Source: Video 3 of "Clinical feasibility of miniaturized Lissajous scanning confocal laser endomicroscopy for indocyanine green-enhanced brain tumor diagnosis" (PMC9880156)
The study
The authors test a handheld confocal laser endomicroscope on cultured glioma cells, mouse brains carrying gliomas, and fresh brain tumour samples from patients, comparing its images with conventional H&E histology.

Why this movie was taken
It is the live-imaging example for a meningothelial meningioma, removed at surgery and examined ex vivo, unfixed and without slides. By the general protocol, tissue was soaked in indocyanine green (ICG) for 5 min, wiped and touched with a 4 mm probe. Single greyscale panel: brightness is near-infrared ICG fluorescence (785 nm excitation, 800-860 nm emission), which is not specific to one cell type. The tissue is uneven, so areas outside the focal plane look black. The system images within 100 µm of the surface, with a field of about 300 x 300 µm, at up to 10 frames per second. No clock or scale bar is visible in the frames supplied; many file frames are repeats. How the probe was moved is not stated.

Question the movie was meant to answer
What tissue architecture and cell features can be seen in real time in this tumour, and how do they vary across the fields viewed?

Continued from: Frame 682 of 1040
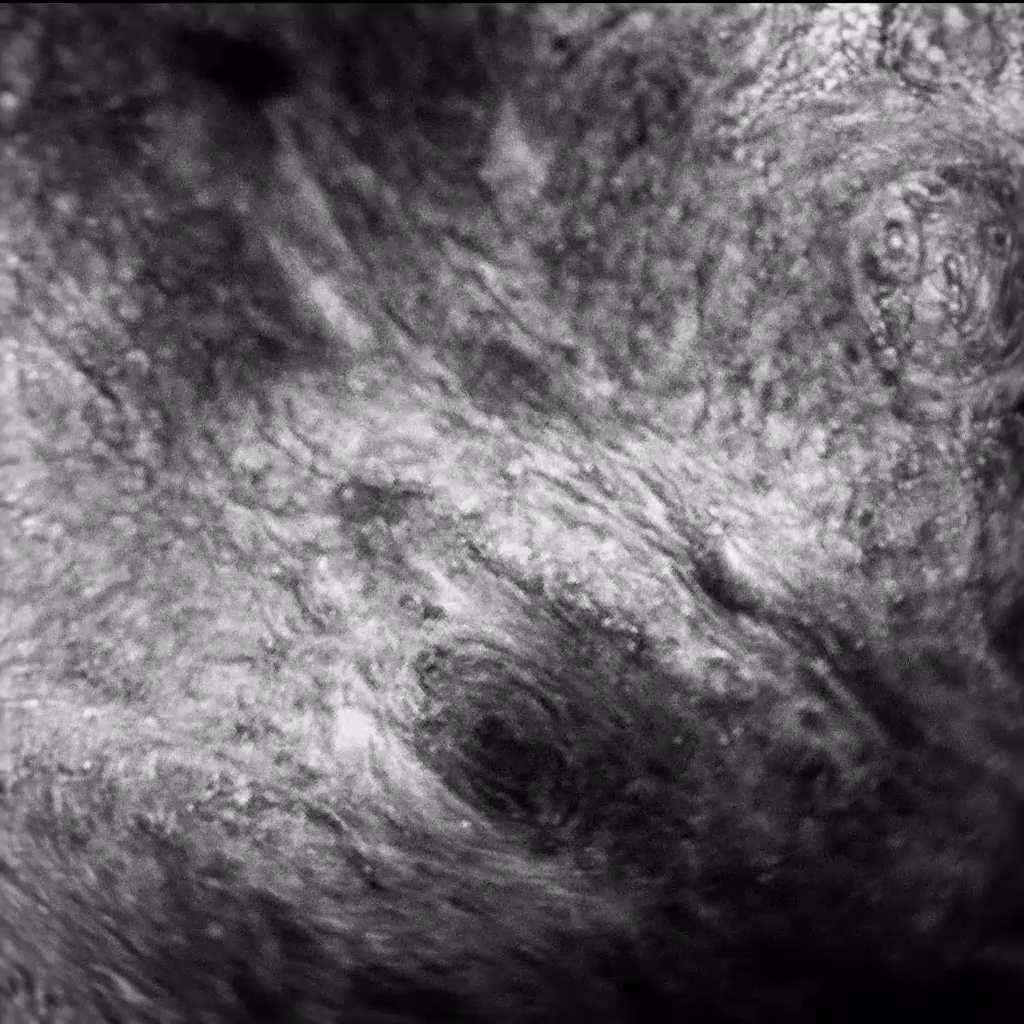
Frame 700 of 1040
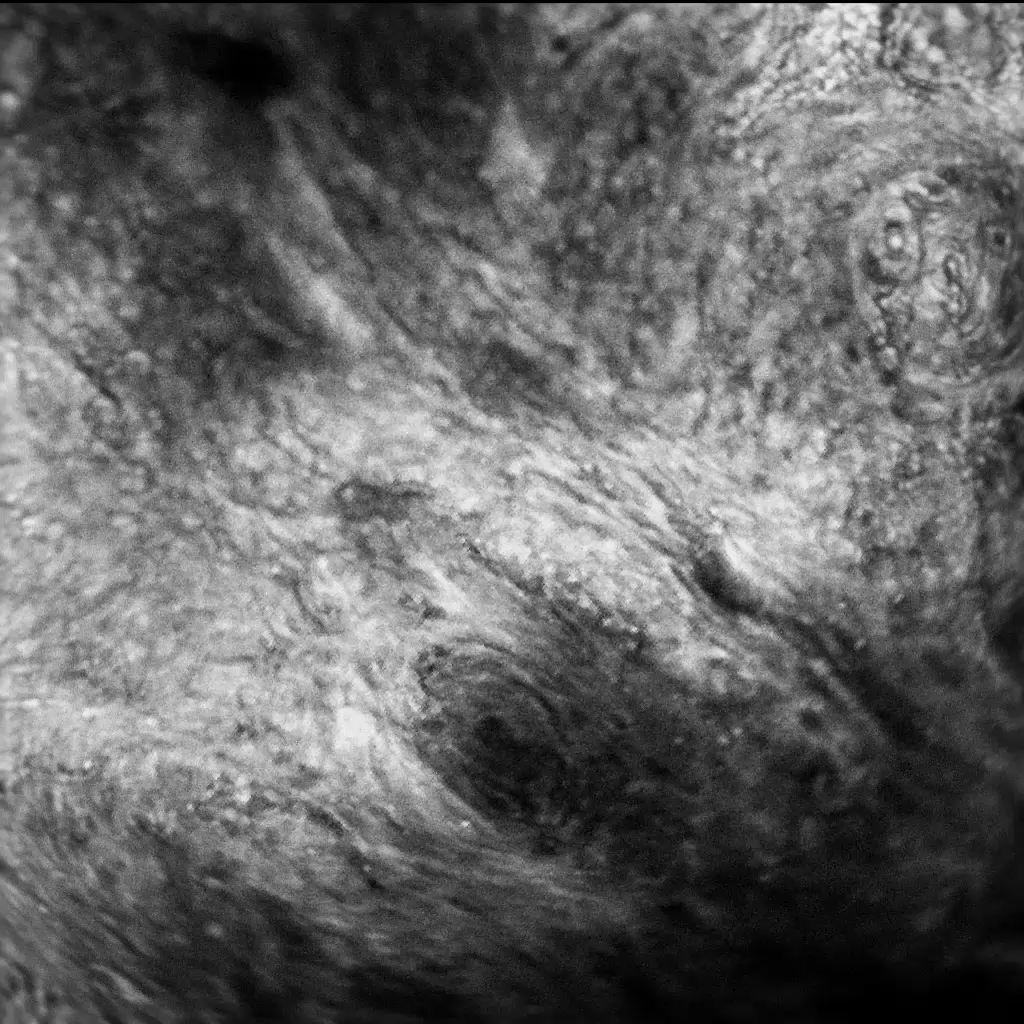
The meningioma did not visibly change. Both whorls, the aligned band and the cleft keep their places, and the last frame's slightly paler central sheet is too small a difference to indicate dye uptake or a focus shift.

The pause makes the right-hand whorl easier to interpret. One enclosed profile keeps a bright centre, a dark ring and a bright rim, about 10-15 µm across if the field is 300 µm. A cell with a dye-excluding nucleus should look dark in the middle, so this is probably a small cell or process wrapped by a neighbour, though a dye-filled capillary or an early psammoma body could look similar. Along the upper edge of the shaded whorl, a row of bright specks only a few micrometres wide also persists. They are smaller than cell bodies and may be cross-cut processes, dye-binding granules or surface debris.

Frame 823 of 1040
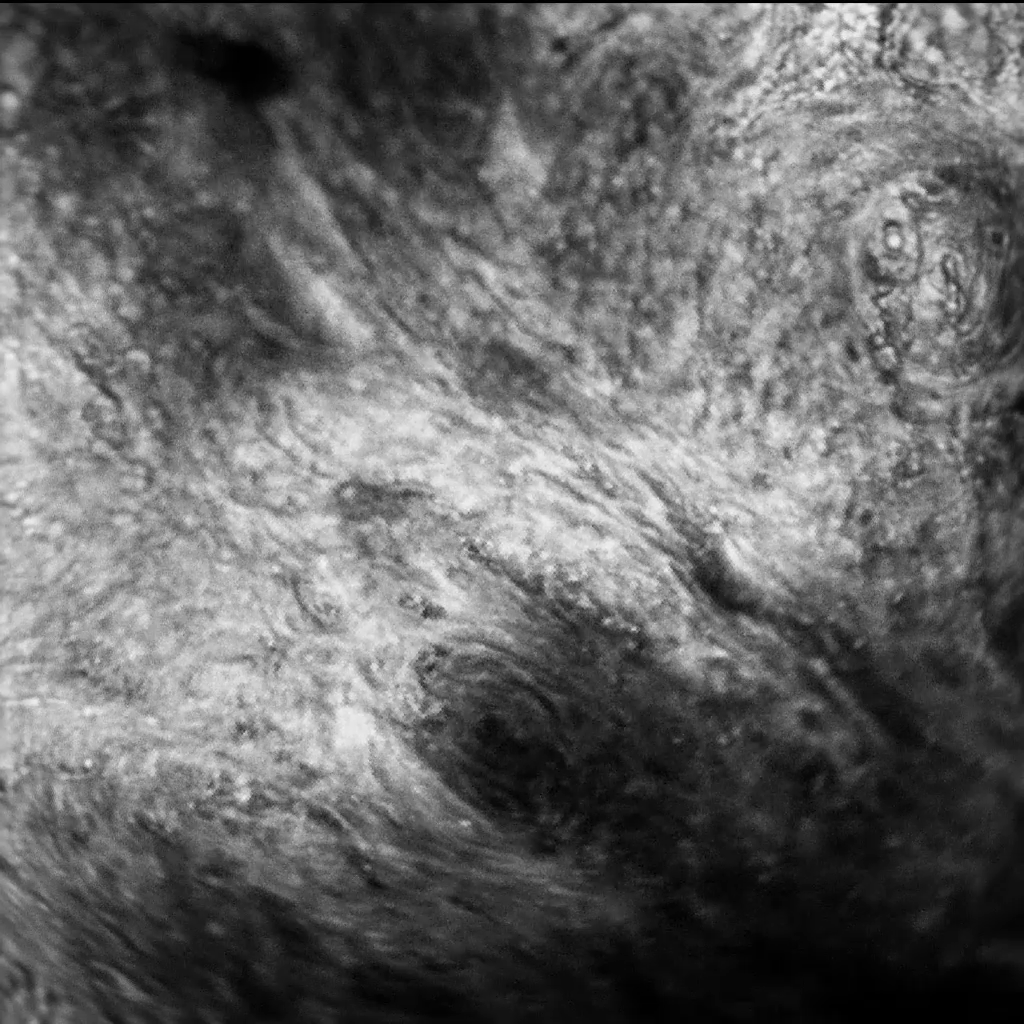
The meningioma stays structurally unchanged: both whorls, the aligned band and the cleft keep their shapes and spacing, with no sign of cells migrating, rounding up or separating. ICG fluorescence does shift slowly between regions. The shaded whorl dims by about a fifth while tissue toward the upper left brightens by nearly a tenth, the same opposite change seen when the view was rocking. A slow drift in depth or tilt explains this better than dye leaving one region, and it makes the interval a weak test of dye exchange.

A marginally crisper view sharpens one feature of the right-hand whorl. The enclosed profile now reads as a small bright core inside closed dark and bright rings, with the curved outer layers passing around it. Such closed, nested contours fit a cell or process wrapped by neighbours, but a cross-cut capillary or an early psammoma body would still look similar.

Beside the cleft, streaks converge on its broad dark end and then run along its narrower tail. Cells or collagen therefore seem to be organised along this boundary, which is probably a fold or a septum between lobules, though a collapsed vessel is not excluded.

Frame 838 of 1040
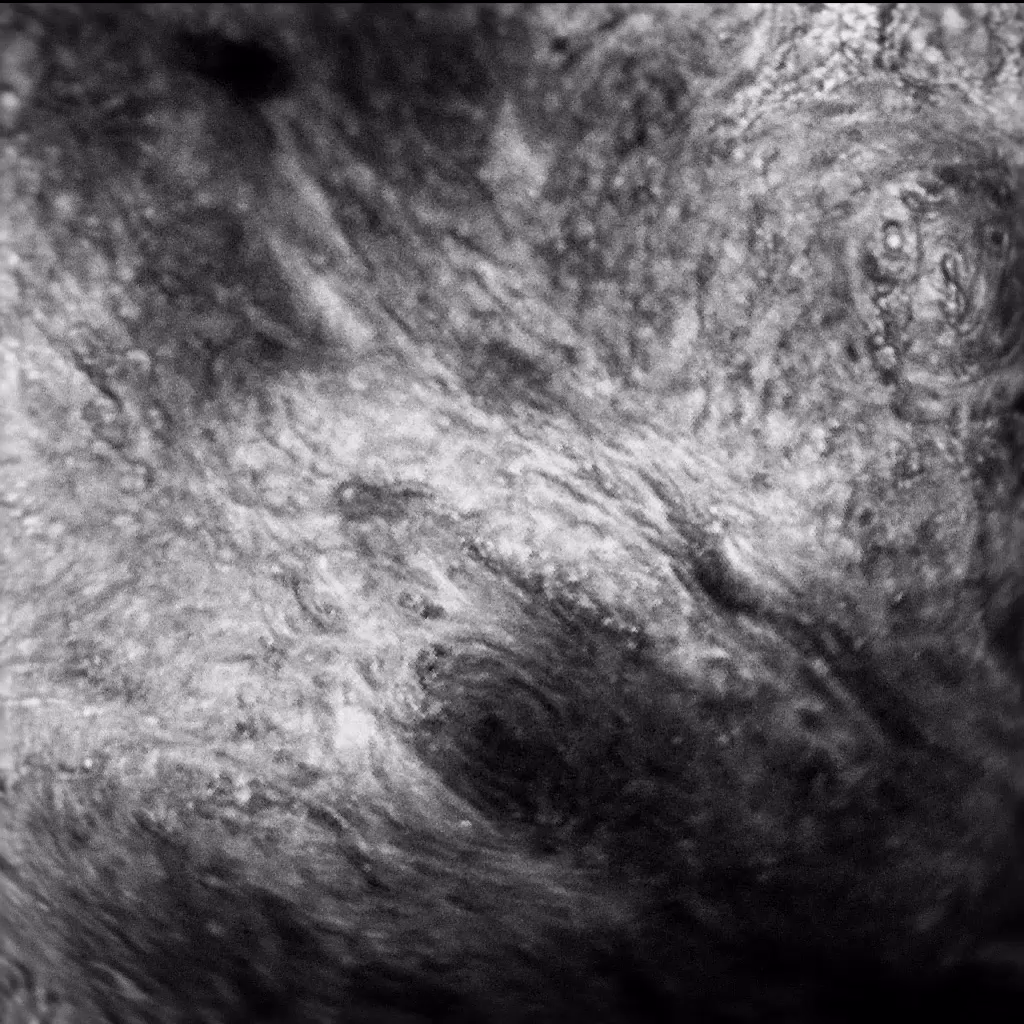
The meningioma did not visibly change: both whorls, the aligned band and the cleft keep their shapes and spacing, so cells neither moved nor separated. The grainier last frame affects the whole field at once while its overall brightness holds, so it is image noise rather than ICG leaving the tissue.

The persistent view does show how two textures meet. Between the aligned band and the right-hand whorl, long streaks give way to a mottle of small dark and bright patches, roughly 5-8 µm across if the field is 300 µm, that stay in place despite the grain. This is probably the same kind of interlocked cells and processes cut more crosswise as they turn toward the whorl, as suggested earlier beside the first cleft. Individual borders remain unresolved, which would fit a meningothelial "syncytium", but cross-cut collagen or slight defocus could also produce the mottle.

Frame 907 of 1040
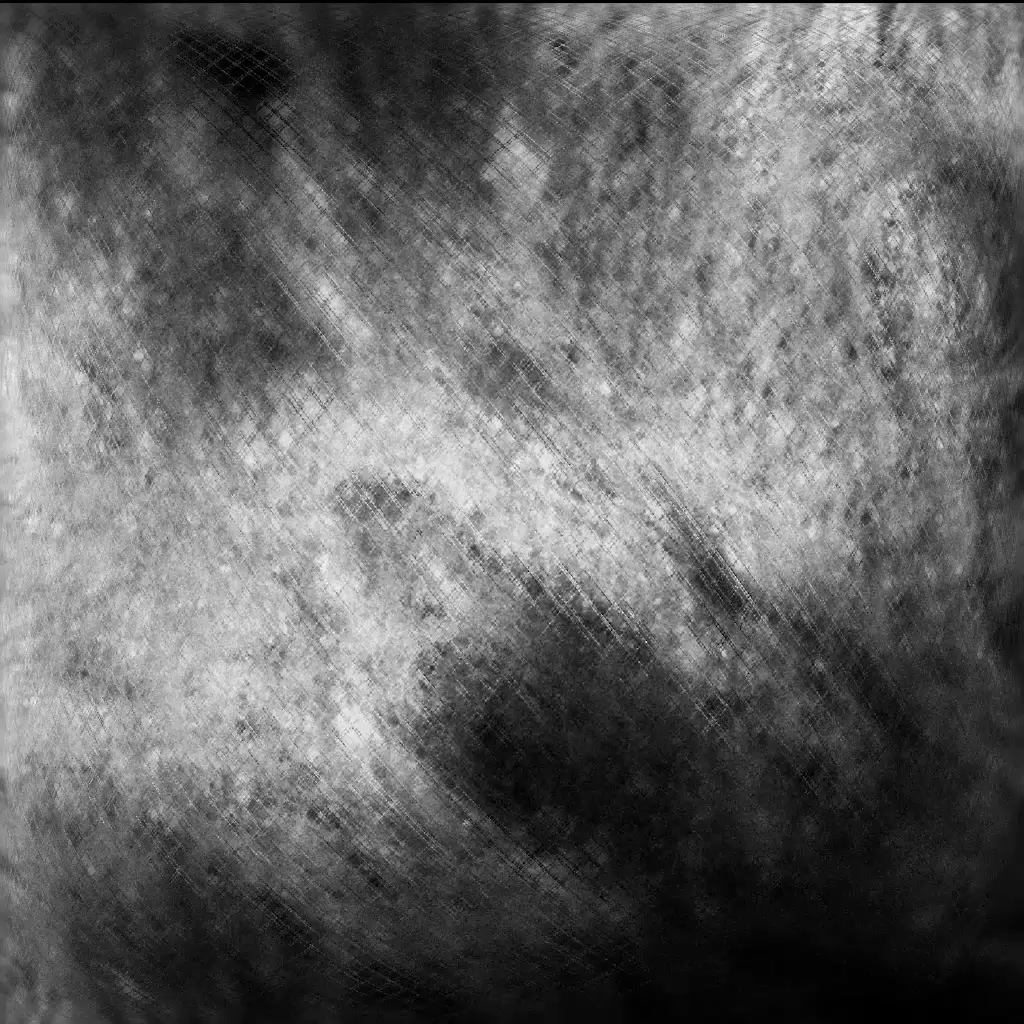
The meningioma stays structurally unchanged for nearly all of this interval, with both whorls, the aligned band and the cleft holding their places; then cell-scale detail disappears everywhere at once in the latest frame. The shaded whorl loses its arcs and the right-hand whorl its enclosed rings, yet the cleft, the dark patches and the bright patch beside the shaded whorl stay almost where they were. Cells that were lysing or detaching would be unlikely to lose their outlines together so abruptly, and ICG staining keeps its broad distribution, so this is not dye loss.

A slip of the probe or tissue during the scan, probably by no more than a few cell widths, would mix neighbouring cells and processes while sparing larger dye patterns. The dense crosshatch supports this, though a depth change could add to it. The beaded grain now covering the sheet should therefore not be read as rounded cells or nuclei, nor as evidence that the whorls have come apart.

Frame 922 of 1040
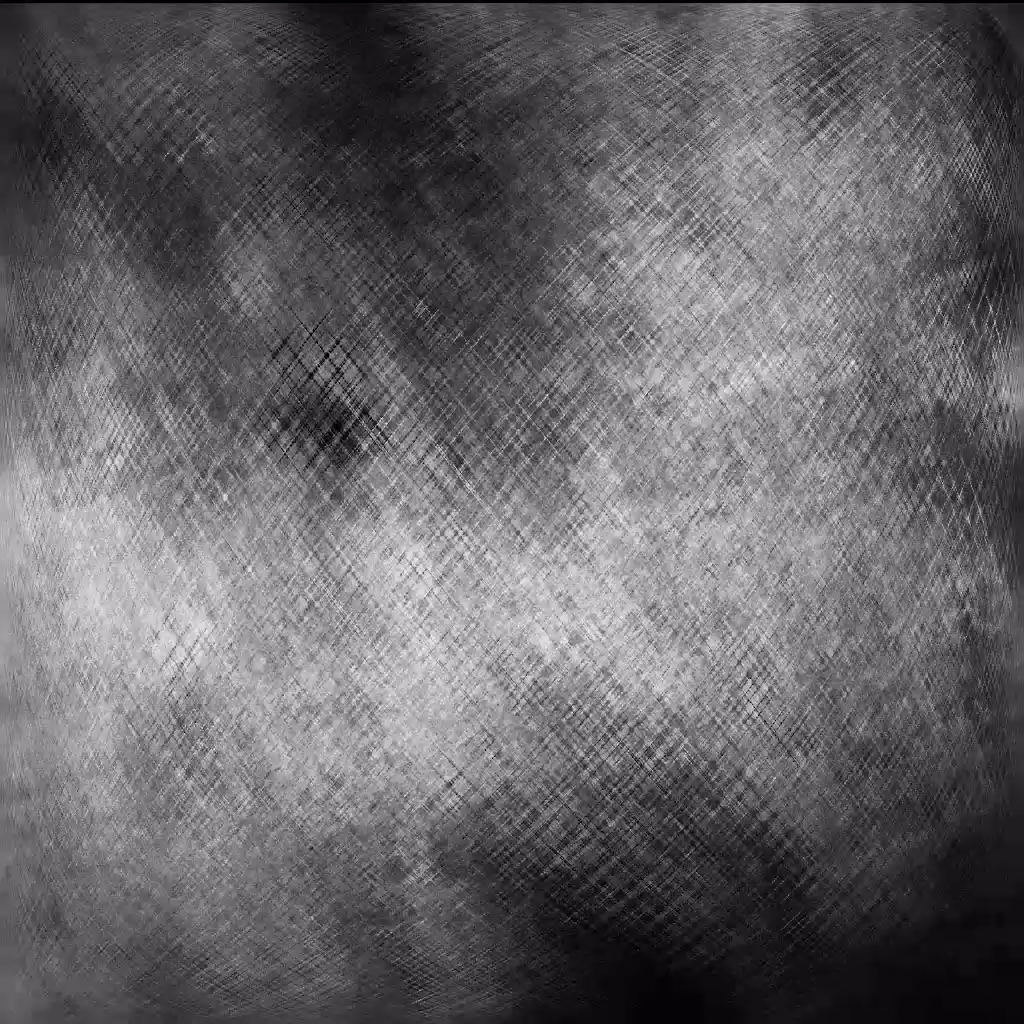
The meningioma tissue is now sliding beneath the probe rather than making a single small slip. The shaded patch that held the whorl is carried roughly 40 µm, if the field is 300 µm, and the cleft moves the same way until it becomes unrecognisable. Bright tissue enters where the sheet's lower-left border was dark. By the last frame, the oval dark spot that lay near the edge of the view and a small bright patch beside it have travelled about 105-110 µm together, keeping their spacing. Cells migrating or losing adhesion could not carry the lobule this far and this fast, so my earlier limit of a few cell widths holds only for the start of the movement.

The compact dark spot now in the left part of the sheet is therefore the same tissue gap or vessel seen before the slide, not a newly opened space. A trace of the shaded patch lags behind it, so the image still combines views from before and after the latest movement. ICG staining stays broad, but its contrast flattens and no whorl layers, rings or streaks can be followed; motion during scanning probably explains most of this, perhaps with some loss of focus.

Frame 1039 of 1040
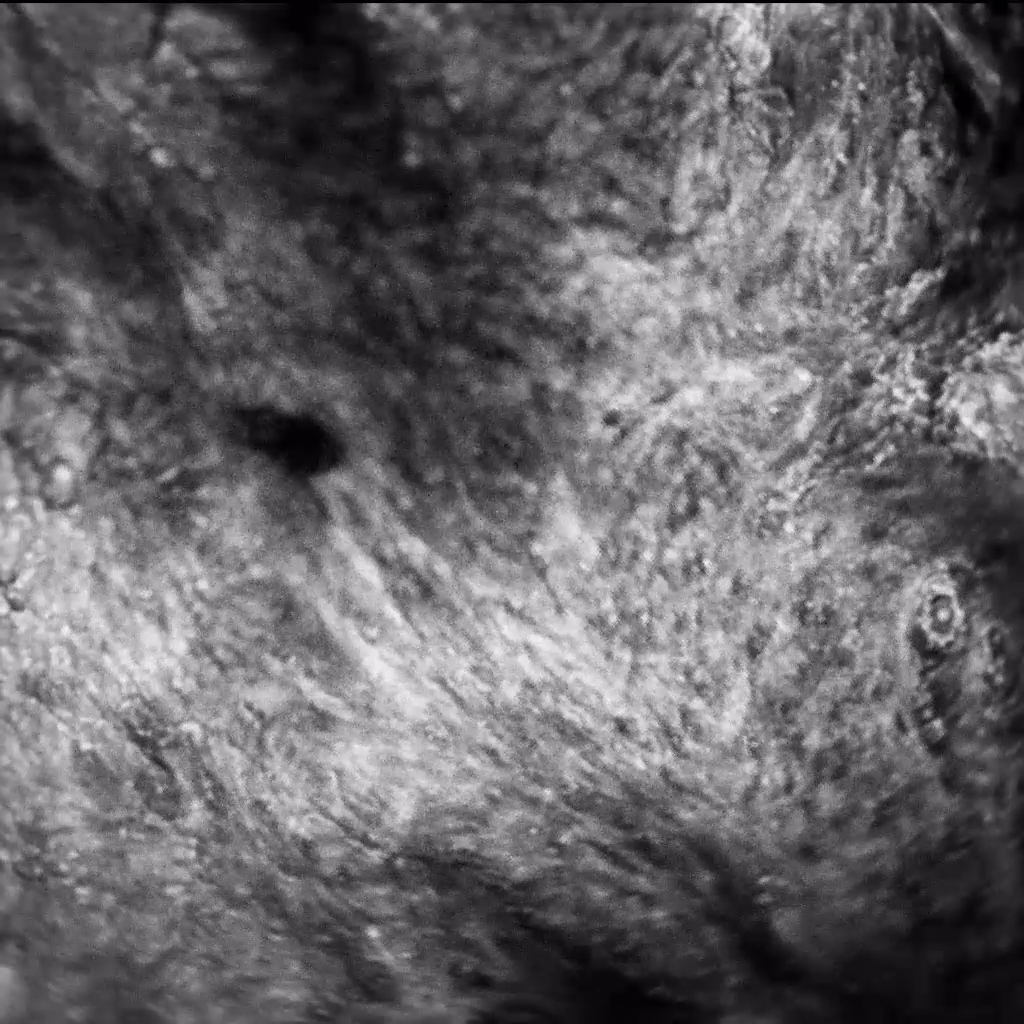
The meningioma comes to rest and cellular detail returns, so the blur was motion during scanning, not damage to the tissue. This is largely the same tissue as before the slide, displaced as one piece by about 110 µm if the field is 300 µm. The sharply edged dark oval, roughly 30 by 15 µm, and the streaks fanning from its edge return together. The oval is probably a real space or small vessel, though no wall is resolved. The shaded whorl has been carried out of view.

The target-like profile about 13 µm across, with a bright core and dark ring, is the one enclosed by the right-hand whorl. The knobbly profiles below it and part of a surrounding arc also return, but the outer layers are dim and the far edge of the whorl lies beyond the field. Tissue on the opposite side has brightened, so a change of tilt or depth explains this better than layers coming apart. A wrapped cell, a cross-cut capillary or an early psammoma body all remain possible for the target. Beaded clumps near the right margin may be loosened cells or debris.

That margin dims and then recovers as the tissue shifts by about 2 µm, fitting a further brief tilt or depth change and not dye loss. Differences between these two views therefore owe as much to focus as to the tissue sampled.

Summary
Meningothelial meningioma cells resemble arachnoid cap cells, and in histology they interlock and wrap into lobules and whorls. Excised and soaked in ICG, this tumour shows dye access and binding, not perfusion. No clock is visible, so times are file frames. The views overlap, and together they follow one piece of tissue over about 385 µm if the field is 300 µm. In the first field (61-370), aligned streaks surround a cleft. Dark ovals give way to a swirl and a whorl by frame 130 as the optical section changes. At 373 the view jumps by about 90 µm, probably at a cut, and the ovals return. A second whorl is already dimly layered there. Tissue then slides (418-513), and by 480 two larger whorls are visible. One fades and returns with the same arcs (547-670). Its brightness drifts down slowly until motion blurs the view (907-922).

The final view is largely the same tissue displaced by about 110 µm. The shaded whorl has left the field and the right-hand whorl's outer layers are dim, with depth or tilt changed. Cell migration, remodelling and sustained dye loss were never evident.

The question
Partly. Real-time ICG imaging shows architecture well: aligned tissue (61, 241), a whorl at the sheet margin (130-370) and two larger whorls (480, 670-838). Cell features are weaker. Dark ovals (61, 373) and soft grey ovals (241) are probably nuclei or cell bodies. In mouse glioma, ICG leaves nuclei dark within bright cytoplasm [PMC13597325], and this study's pituitary adenoma movie shows dark, nucleus-like ovals in bright tissue much more clearly. Here borders, junctions and nuclear detail are mostly unresolved, and collagen cannot be separated from processes. Fields vary in whorl number, size and clarity. Some of that is tissue sampled, but frames 547-670, and 700 versus 1039, show that focal depth or tilt alone can hide a whorl. Frames 418, 424, 508, 907 and 922 are unreliable for cell detail. Diagnosis still needs matched histology.

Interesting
1. A target-like profile, about 13 µm across, stays distinct in frames 700 and 1039 while its surrounding whorl layers fade. It may extend through depth, as a capillary could, or be a wrapped cell. Psammoma bodies in another meningioma were larger, 20-60 µm [PMC11671560], so it would have to be a small or early one. Confidence is high that it is the same structure, low on identity. Test with a depth stack, then CD34, EMA and calcium staining.

2. Dark ovals beside the first cleft give way to a swirl (61 to 241), and the same ovals return at 373 as the optical section moves back toward the opening view. They are probably different levels of one lobule, with rounded and wrapped profiles perhaps from the same cells. Confidence is moderate to high on depth, low on shared cell identity. Test with a nuclear dye plus ICG in a registered depth stack.

3. The whorl that looks dim in frame 700 was brighter than the right-hand whorl at 480, and its brightness varied several-fold while its arcs stayed the same. Its dimness is therefore mostly focus, tilt or position in the field, and single views cannot compare dye uptake between whorls. Confidence is high for an optical cause; a smaller difference in dye entry is not excluded. Test by imaging each whorl centred at measured depths, then measuring ICG in cross-sections.

